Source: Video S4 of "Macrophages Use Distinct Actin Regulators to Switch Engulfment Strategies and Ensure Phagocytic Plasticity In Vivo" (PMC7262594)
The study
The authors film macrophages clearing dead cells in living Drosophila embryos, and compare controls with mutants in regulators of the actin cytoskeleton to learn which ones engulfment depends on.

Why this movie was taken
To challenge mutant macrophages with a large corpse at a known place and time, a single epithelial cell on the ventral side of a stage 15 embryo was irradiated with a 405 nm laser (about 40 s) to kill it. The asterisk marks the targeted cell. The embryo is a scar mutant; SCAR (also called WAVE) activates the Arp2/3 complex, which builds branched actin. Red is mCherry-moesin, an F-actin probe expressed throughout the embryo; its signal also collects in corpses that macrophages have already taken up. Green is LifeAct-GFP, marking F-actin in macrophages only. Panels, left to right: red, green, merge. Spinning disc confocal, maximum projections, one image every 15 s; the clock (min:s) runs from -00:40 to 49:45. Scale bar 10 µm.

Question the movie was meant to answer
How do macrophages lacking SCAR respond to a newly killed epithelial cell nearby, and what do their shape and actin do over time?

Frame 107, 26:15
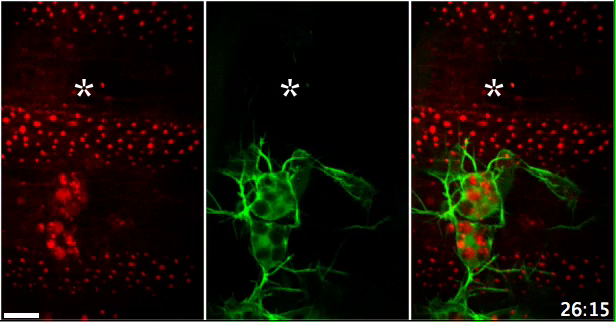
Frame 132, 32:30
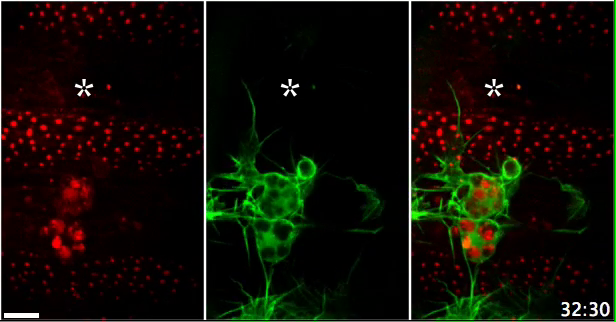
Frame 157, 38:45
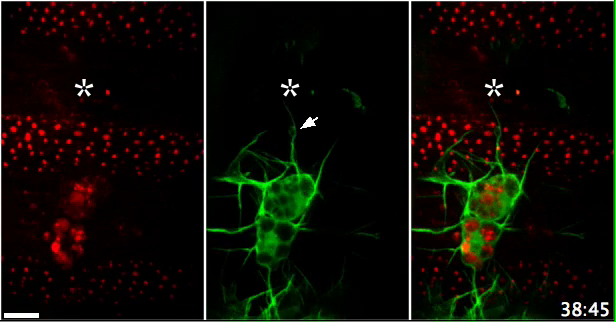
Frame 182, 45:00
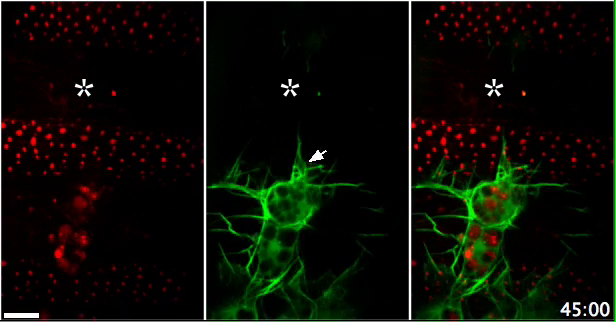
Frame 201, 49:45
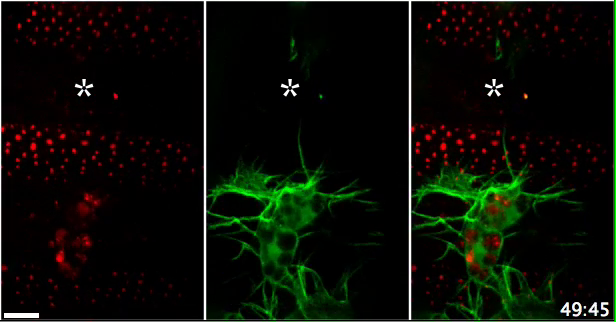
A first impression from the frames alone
A LifeAct ring forms on a thin spike and is drawn back to the body without a lamellipodium. Seen: a swelling on a process about 20 µm long resolves into a ring about 3 µm across by about 39:30-40:00. It stays a discrete stalked structure, nears the body by 42:30-44:00 and merges into a tuft at 45:00. Known: phagocytic cups are usually thought to rely on SCAR/Arp2/3-built branched actin. Inference: linear actin (Ena or formins) plus retrograde flow or myosin could shape a small cup and haul it in, so capture would be separable from lamellipodial advance. The cargo is unproven: no clear mCherry follows it, although the target was probably bleached and could be unlabelled. A loop of folded filopodium remains possible.

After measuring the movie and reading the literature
Spike-borne actin cup retracts: the paper's own result
In one event, a fly macrophage lacking the actin regulator SCAR forms a small actin ring on a long thin spike and pulls it back to its body; no cargo can be seen in it here, and it is the behaviour the source paper filmed, counted and named "filopodial phagocytosis".

What could not be shown comes first. No cargo is visible in this ring. Its lumen is no redder than its surroundings at frames 157-166, and a later red rise is a fixed epithelial denticle. The test is weak: epithelial red had faded from 179 to 9 grey levels, and in Video S5, where debris can be seen by eye, the same measurement was above local background in only 6 of 8 frames. A folded filopodium is not strictly excluded in this one projected event.

What is seen is real. Macrophages usually surround a dying cell with a broad actin sheet; this one lacks SCAR and shows no such sheet at its front. A filopod grows towards the target from frame 142 and its faint tip comes within about 5 µm of the asterisk. A loop appears beside the shaft in 6 of 6 frames 156-161, about 13 µm short of the asterisk, and becomes a ring about 3 µm across by 40:00-41:00. It moves about 5 µm towards the body in the cleanly tracked 2 minutes, and about 8 µm in 4 minutes if the later loops are the same ring, which is uncertain as tracking fails at frame 174. It merges into a tuft by about 45:00.

A phagocytic cup is the most likely reading because of other evidence. Stalked cups occur in 3 of 5 other movies, none of them scar. The matched control moves its cells to the target and forms a large cup. In figures, a scar filopod carries a labelled bacterium along its shaft and Annexin V outlines filopodial cups.

The reader's idea, linear actin builders making a small cup so that capture is separable from sheet advance, is the source paper's conclusion. The arrow was drawn by the authors. Fig. 2B appears to show this event and Fig. S1A its extension (inferred from shape). Figs. 2 and 3 count the mode, measure cups, place Dia and Ena at shaft and cup, and show that removing their activity suppresses the excess. Retrograde flow or myosin as the hauling force is untested here, and I found no test of it in the paper. Filopodia pulling targets inward is older, as cited in PMC3791455.

Only the lateral origin of the ring is not drawn in the paper. It is one event, and the text and Fig. 4C already place cargo on the shaft. The finding is real, but is the paper's headline result.

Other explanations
1) Hairpin or folded filopodium without cargo: about 10%. For: it begins as a side loop (6 of 6 frames 156-161), more loops at 174-180, no red, no z-stack. Against: rounded closed ring with one stalk at 162-170, and precedents with labelled cargo. 2) Two filopods crossing in projection: about 4%. For: filopods lie close to the shaft at 152-158. Against: ring stays whole while moving. 3) Red material carried in at 169-171: rejected, fixed denticle. 4) Tissue drift makes the retraction: rejected, 3-4 of 32 px. 5) Residual SCAR-independent Arp2/3 shapes the cup: not excluded by this movie; against it, similar filopods in arp3 mutants (Fig. 2B); for it, Arp3 is present on wild-type filopodial cups (Fig. S1D).

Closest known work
PMC7262594 (source, opened): same event, mechanism and contrast with lamellipodial engulfment; nothing central is left as new. PMC3791455 (opened): mouse macrophage filopodia hook E. coli but pick-up needs a lamellipodium; it cites Kress et al. 2007 (not opened) for filopodia pulling targets inward. Same: capture by filopod. Differs: cultured cells, no cup on the shaft. PMC9674339 (search opening only): zebrafish microglia engulf neurons with microtubule-based branches; different cytoskeleton. Rotty et al. 2017 (not opened; cited): phagocytosis in Arp2/3-deficient mouse macrophages.

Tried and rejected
First red-lumen values used a wrong panel offset (214 px) and are discarded; 205 px came from correlating panels with the merge. Red at frames 169-171 traced to a fixed denticle. Positive control for the red test in S5 was weak (6 of 8 frames). No second stalked ring identified in the main movie: the cup at frames 111-144, upper right, is larger and on a broad cell part. Kymograph too crowded for a clean speed.

